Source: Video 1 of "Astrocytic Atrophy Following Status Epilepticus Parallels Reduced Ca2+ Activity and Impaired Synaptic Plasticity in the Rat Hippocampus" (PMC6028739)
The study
The authors induce status epilepticus (SE) in rats with lithium-pilocarpine and, 2–4 weeks later, use acute hippocampal slices to compare astrocyte shape, coupling, potassium clearance, calcium activity and synaptic plasticity with controls.

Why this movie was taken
It illustrates spontaneous calcium events detected in CA1 stratum radiatum. Slices were loaded with Oregon Green 488 BAPTA-1 AM (brighter when calcium rises) and the astrocyte marker sulforhodamine 101, and imaged by confocal microscopy at 1 frame/s for 10 min at 34°C. After denoising, signals above a statistical threshold were grouped into events in x, y and time; those lasting at least 2 s were considered astrocytic. Left: the x-y field. Right: an x-y-time box (axes X, Y, T). This appears to be processed data, not raw fluorescence. The colour scale is not explained; brighter colours may mean stronger signal. No clock or scale bar is visible, and whether the slice is control or post-SE is not stated.

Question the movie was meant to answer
Where and when do spontaneous calcium events occur in the astrocyte network, and how large and long are they?

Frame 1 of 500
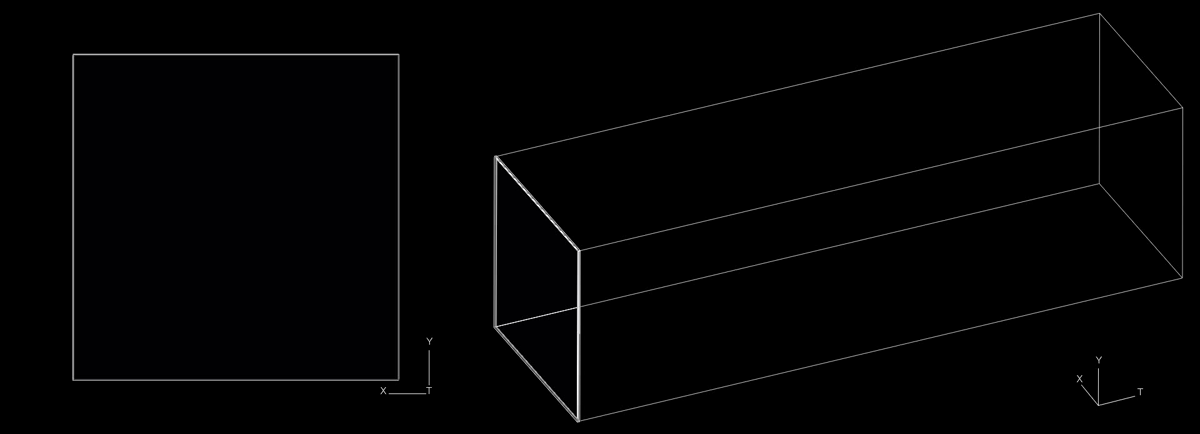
Astrocytes in CA1 stratum radiatum spread fine, spongy processes among the Schaffer collateral synapses onto pyramidal-cell dendrites, and gap junctions couple them into a network. In other work, their spontaneous calcium rises come mainly from IP3-driven release from the endoplasmic reticulum, typically after transmitters activate Gq-coupled receptors, and from calcium entry across the membrane in thin processes. Pumps then return calcium to the stores or out of the cell. Many events stay within part of one process, while others reach the soma or neighbouring cells. Such signals can influence transmitter release and synaptic plasticity, so a network remodelled by status epilepticus might signal differently.

The experiment maps where these rises start, how far they spread and how long they last, using Oregon Green BAPTA-1 to report calcium and a 2 s minimum duration to set aside brief, probably neuronal, signals.

At the start, no astrocyte shows a detected calcium event: the tissue plane is empty, and the space-time box has no history yet. Because resting fluorescence has been thresholded away, this means no qualifying rise here, not absent cells or zero calcium. One empty frame cannot show whether the network is unusually quiet, nor whether the slice is control or post-SE.

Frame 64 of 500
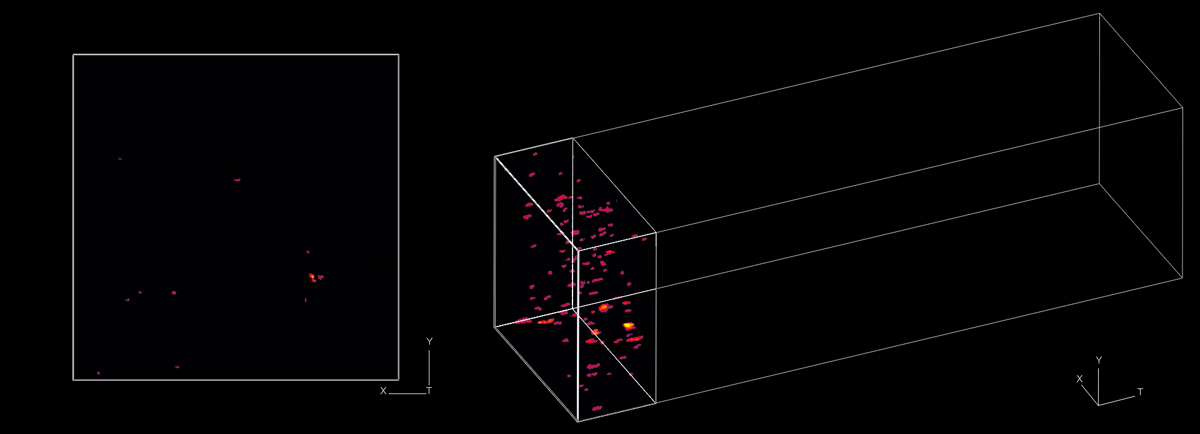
The astrocyte network is active, but as separate, local calcium rises. The first appear within about ten frames and the number fluctuates: only two or three sites near frame 27, then about ten, then about twenty at frames 57–62 before easing now. No wave crosses the tissue, so whatever triggers these rises is not recruiting the coupled network as a whole.

Each small event is probably a patch of one fine process, where a few IP3 receptors open or calcium enters across the membrane, then buffering, pumps and receptor inactivation end it before it spreads. Most last only a few frames, and the picture changes only about every second frame, so their time course is barely resolved.

A few rises are larger and stronger. Around frame 33 two sites about a fifth of the field apart are active together, and one of them fires again, more intensely, from about 57 to 67. More release sites probably joined in there, perhaps in a thicker branch or a soma, and the return to the same place suggests a domain that can be re-triggered. Local dye loading could also contribute, and without visible anatomy I cannot assign events to process or soma. Some of the faintest specks may be noise that passed the threshold.

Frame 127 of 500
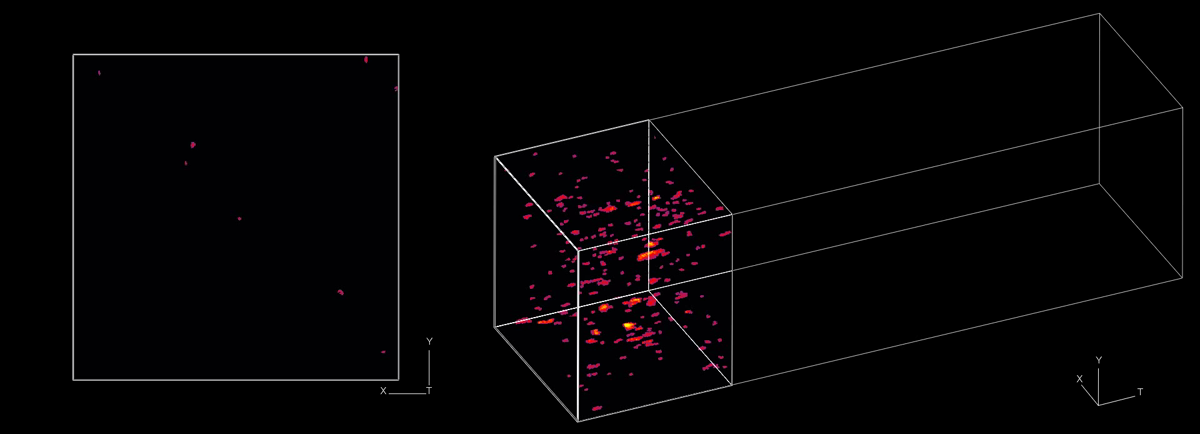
The astrocytes keep signalling as separate local calcium rises, but the rate fluctuates. Active sites fall to about three at frame 68, hover near ten, reach about twenty at frames 104–109, and are back to about nine now. This could be a shared transient drive, such as a brief increase in transmitter release, or chance overlap. No front crosses the tissue. At frame 111 every site dims together for a single frame, which is too uniform for separate calcium domains and is probably a display or processing effect.

During the busier spell, two neighbouring sites start larger, stronger signals almost together. One ends within about 12 frames while the other persists for about 23, leaving a longer trace along time. They may be branches of one cell, but their different endings suggest that release and clearance are controlled locally; prolonged IP3 production or continued calcium entry could sustain the longer event.

Another site is active three times, around frames 69–79, 88–99 and 108–115, with roughly ten silent frames between. That suggests a process that can be re-triggered once its IP3 receptors recover and its stores refill, although I cannot exclude a signal that merely dipped below threshold.

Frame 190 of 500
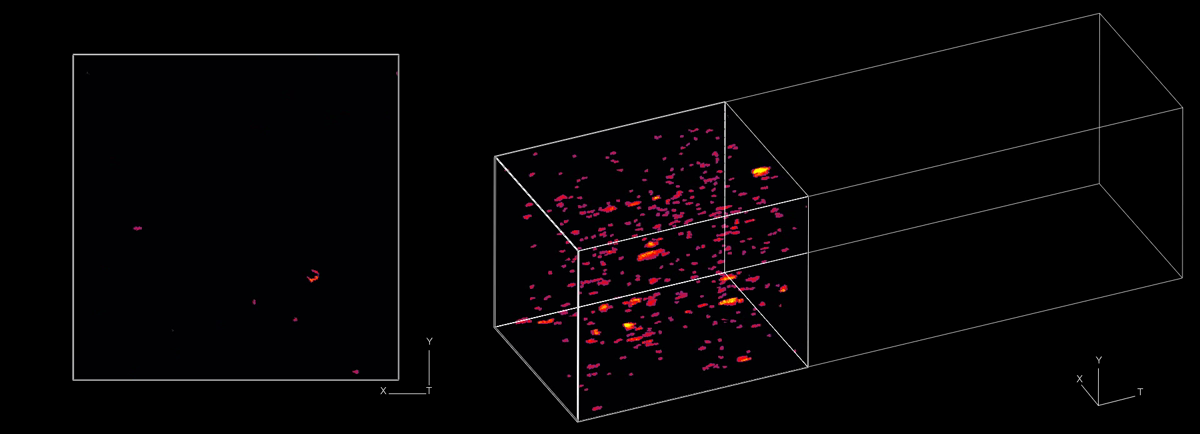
Local calcium rises continue across the astrocyte network, and several strong events come from sites that fired before. The two sites that were strong together near frame 33 are active together again, one from about 129 to 144 and the other from about 135 to 156. The second then falls silent for about 30 frames and is active again now, its fourth appearance. Such returns suggest favoured release sites, probably re-triggered once IP3 receptors recover and stores refill, or by renewed input from nearby synapses. In other work, cortical astrocytes had spontaneous calcium hotspots, often at somata or endfeet [PMC4632942]. The current signal is an incomplete ring, so perhaps only part of that domain is above threshold.

A site at the field border starts as a faint spot at about frame 168, becomes the largest event so far by 176, and is gone by 185. That growth fits calcium-induced recruitment of neighbouring IP3 receptors, followed by clearance; its true size is unknown because it may extend beyond the field.

Active sites climb to about twenty around frames 170–177, then drop to about five by 185–190. The other dimming, at frame 152, again affects the whole field and follows the last by about 41 frames, so it is probably technical. No strong event launches a wave, so gap-junction coupling alone is not spreading these rises.

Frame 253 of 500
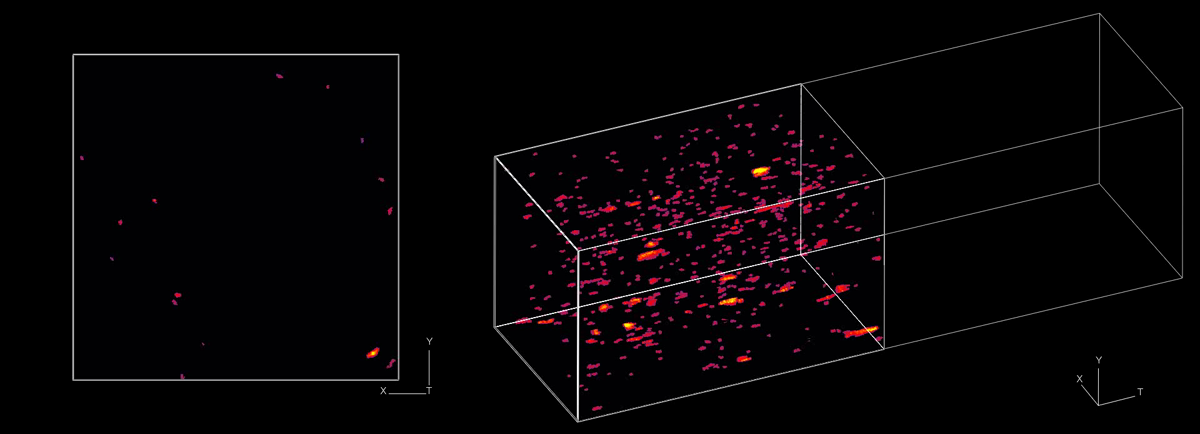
The astrocytes now show one rise that builds slowly instead of flashing and clearing. Near a corner of the field, a site that produced only a ten-frame event around frames 139–149 is active again. A faint spot at about frame 227 becomes a small irregular patch within a few frames, then a compact signal, and from about 246 it is the strongest active event, with an intense core. Its nearly unbroken trace implies about 25 frames of sustained calcium elevation so far. Release or entry has probably outpaced the pumps, perhaps as calcium sensitises nearby IP3 receptors while IP3 production continues. From about 238 the patch keeps nearly the same area while its signal strengthens, so the same domain can support a short or a long rise.

A weaker site near the opposite border lasts even longer, about 32 frames (209–241), but breaks into separate spots and then disappears, as if parts of one domain fall below threshold at different times. The recurrent ring-shaped event ended by about frame 196.

Elsewhere small sites come and go, usually about eleven at once, with fifteen to nineteen around frames 215–219 and again close to twenty now. All sites dim together for one frame at 236, once more probably a technical effect. The strong event recruits no wave. A small spot beside it could be a neighbouring branch or an independent event.

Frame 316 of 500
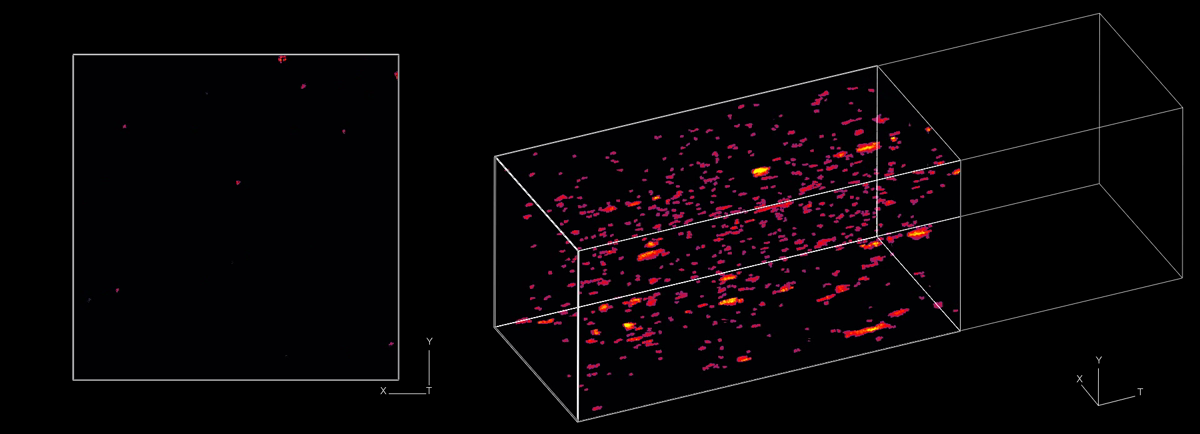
The astrocytes pass through the busiest spell so far, with several strong events overlapping at separate sites. The corner event first shrinks to a weak remnant within about ten frames and then disappears, so clearance ends it faster than it built up.

Active sites swing between about ten and twenty, then jump to about 26–32 around frames 280–285 and fall back to about ten by 290. This makes a shared drive, such as increased synaptic release, more plausible, but the jump directly follows another one-frame dimming of the whole field at 277. These dimmings come about every 42 frames, a regularity that points to acquisition or processing, so part of the apparent synchrony may be technical.

During the crowded moment, the site that fired three times around frames 69–115 and was weakly active at 258–270 returns as the largest event so far and fades by about 295. A distant site last strong near frame 90 is active at almost the same time (279–295). As they fade, the site that twice fired with the ring-shaped one grows into a strong event (285–305), this time alone, then shrinks back to spots. No front links them, so these are probably separate local releases.

The border site that flared near frame 176 is active at 266–275 and again at 283–289, falls silent, and restarts now, another sign of re-triggerable domains.

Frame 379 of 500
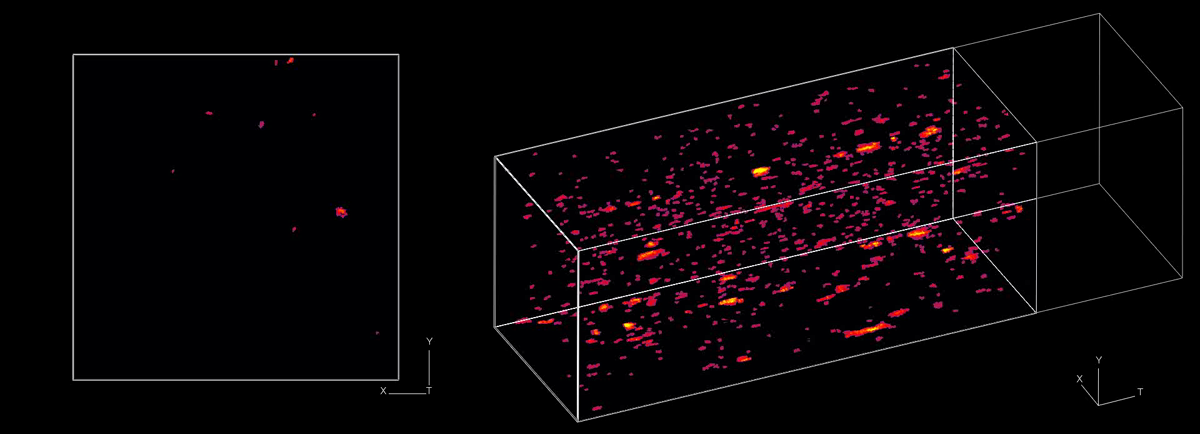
The astrocyte network falls almost silent and then recovers abruptly. Active sites number about ten to fifteen early on and nineteen at frame 340, then decline over about 17 frames to one to three at 356–359. About fifteen are active at 362 and about twenty at 363–365, before the count settles near ten. The gradual decline at scattered sites suggests a loss of shared drive, such as less transmitter release, rather than each domain becoming refractory on its own. It lasts far longer than the one-frame field-wide dimming, which recurs at 361 and may sharpen the apparent recovery. Chance, or a slight focus or baseline shift affecting detection, could also explain it.

Before the lull, the ring-shaped site, silent since about frame 196, fires a small but intense event (320–329), and the site that dominated the last crowded moment fires a broad patch again (330–345). Each clears within about 10–15 frames, so neither sustains calcium release for long.

After the lull, the ring-shaped site's neighbour restarts at about frame 375 and strengthens within about five frames into the largest current event, again fitting local recruitment of release sites. Paired spots also reappear at the recurrent border site. The recovery shows no spreading front, so activity probably restarts independently at many sites.

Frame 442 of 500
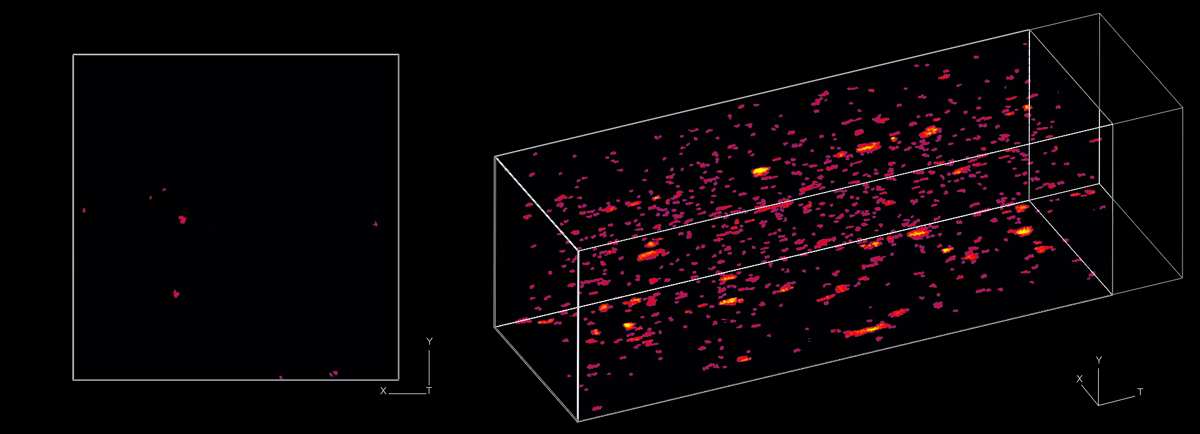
The astrocyte network moves from a cluster of strong local events to mostly weaker ones. As the largest event from the last note fades (gone by about frame 387), its ring-shaped neighbour fires intensely from about 381 to 396. These two sites also overlapped near frames 33 and 129–156, so they may share input or be coupled parts of one cell, although each has also fired without the other. The intense trace lasts about 15 frames, consistent with release from many IP3 receptors ended by receptor inactivation and pumps.

A weaker patch then appears beyond it as it ends, and lasts from about 397 to 411. The order could suggest a signal passing between neighbouring domains, but the traces stay separate, no front joins them, and the same patch was active around 72–84 and 217–232 while its neighbour was silent. Independent release is at least as likely. The recurrent border site also gives another brief, intense event (393–400).

Afterwards mainly weak events are added. Active sites drop from about sixteen at frame 383 to three or four by 412–415, recover to about five to ten, and briefly reach about fifteen near 438; two modest patches are active now. Strong events are thus rarer than small ones and irregular in time, perhaps because they need coincident input and replenished stores.

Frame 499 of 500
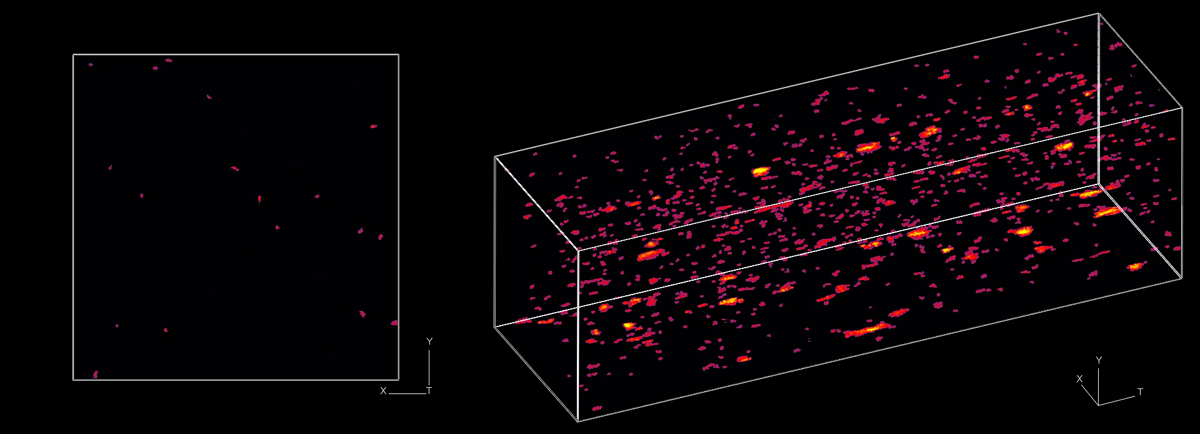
The astrocyte network ends with another cluster of strong but separate calcium rises, nearly all at sites that fired before. After a one-frame field-wide dimming at 443, one of the modest patches from the last note is already intense at 444; it was also strong near frame 107, and it ends by about 457. The border site flares at 445–452, and the ring-shaped site (445–470) and its neighbour (449–460) are active together again, this time with the ring-shaped one first. Two further sites follow, one last strong near 285 (459–478), the other the corner site (461–475). Active sites peak at about 26 near frame 453, fall to about four by 487, and end near eighteen. This staggered timing at distant sites fits shared drive, with each domain recruiting and clearing calcium at its own pace, better than a travelling signal.

The completed time record contains many short, isolated traces, most lasting only about five frames, and a minority of larger or longer ones. About three-quarters of the strong events come from eight small sites covering only a few percent of the field, far more clustering than random placement gives. Strong calcium release therefore belongs to a few favoured domains, perhaps somata, thick branches or well-innervated processes. No continuous front links the traces, so coupling did not produce a detectable network-wide wave, though subthreshold spread could be missed. This alone cannot show whether the slice is control or post-SE; that needs comparison of event rate, size and duration across slices.

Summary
Astrocytes in CA1 stratum radiatum generate local calcium rises, which other work attributes mainly to IP3-driven store release and calcium entry in fine processes, ended by buffering and pumps. Times are movie frames; the display updates only about every second frame, so a movie frame need not equal one second. No event was detected at frame 1. Afterwards about eleven sites were usually active at once, with busier spells of about twenty near frames 60, 107 and 175, up to 32 near 283, about twenty again just after 361, and 26 near 453. Activity fell gradually to one to three sites at 356–359, then rebounded. Most events stayed small and lasted about five frames. A minority became strong, typically for 10–25 frames, and most of these came from the same few sites, firing again after tens of frames of silence. One corner event built over about 25 frames to 253, then collapsed. Domains probably recruited neighbouring release sites, but no wave crossed the network by frame 499.

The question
The movie answers this partly. It clearly shows where and when: weak events are scattered throughout the field and recording, whereas strong ones return to a few favoured sites, and the overall frequency varies. Frame 499 shows this best, because its space-time box holds the full record; frames 127, 253 and 379 show it accumulating. Size and duration are only relative: most events occupy a tiny patch and leave a short trace, while a few are broader, stronger or last more than 20 frames. Without a scale bar, clock or explained intensity scale, I cannot give micrometres, seconds or amplitudes. Hidden anatomy prevents assignment to soma or process, and the 2 s rule does not prove astrocytic origin.

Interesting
1. Strong calcium rises concentrate at a few recurrent sites: eight small places, a few percent of the field, give about three-quarters of them, and the most active fire strongly five or six times. This far exceeds random placement, so confidence is high that the clustering is real in these data, but low about its cause. Hotspots, frequently at somata and endfeet, are known in cortical astrocytes [PMC4632942]; well-innervated processes or uneven dye loading are alternatives. Test by mapping raw traces onto sulforhodamine 101 anatomy and blocking IP3 receptors.

2. Distant sites become busy or quiet together without a front, notably the decline between 340 and 359. The number of active sites fluctuates somewhat more than shuffled event times predict, even away from the one-frame field-wide dimmings. Those recur about every 42 frames and are probably technical, so they can sharpen bursts such as those after 277 and 443. Shared synaptic or neuromodulatory drive is possible, with low to moderate confidence; in cortical astrocytes tetrodotoxin did not change event frequency [PMC4632942], and slow events in epileptic hippocampus resisted it [PMC6277884]. Test with raw data, motion controls, tetrodotoxin, purinergic and glutamate receptor antagonists, and simultaneous field recording.

3. Two recurrent sites about a fifth of the field apart overlap in time near frames 33, 135, 381 and 450, although each also fires alone and the leading site changes. They could be parts of one astrocyte, coupled cells or targets of the same input. Confidence is low, since the pair was picked out afterwards. Test by filling one astrocyte with dye and repeating with gap junctions blocked.

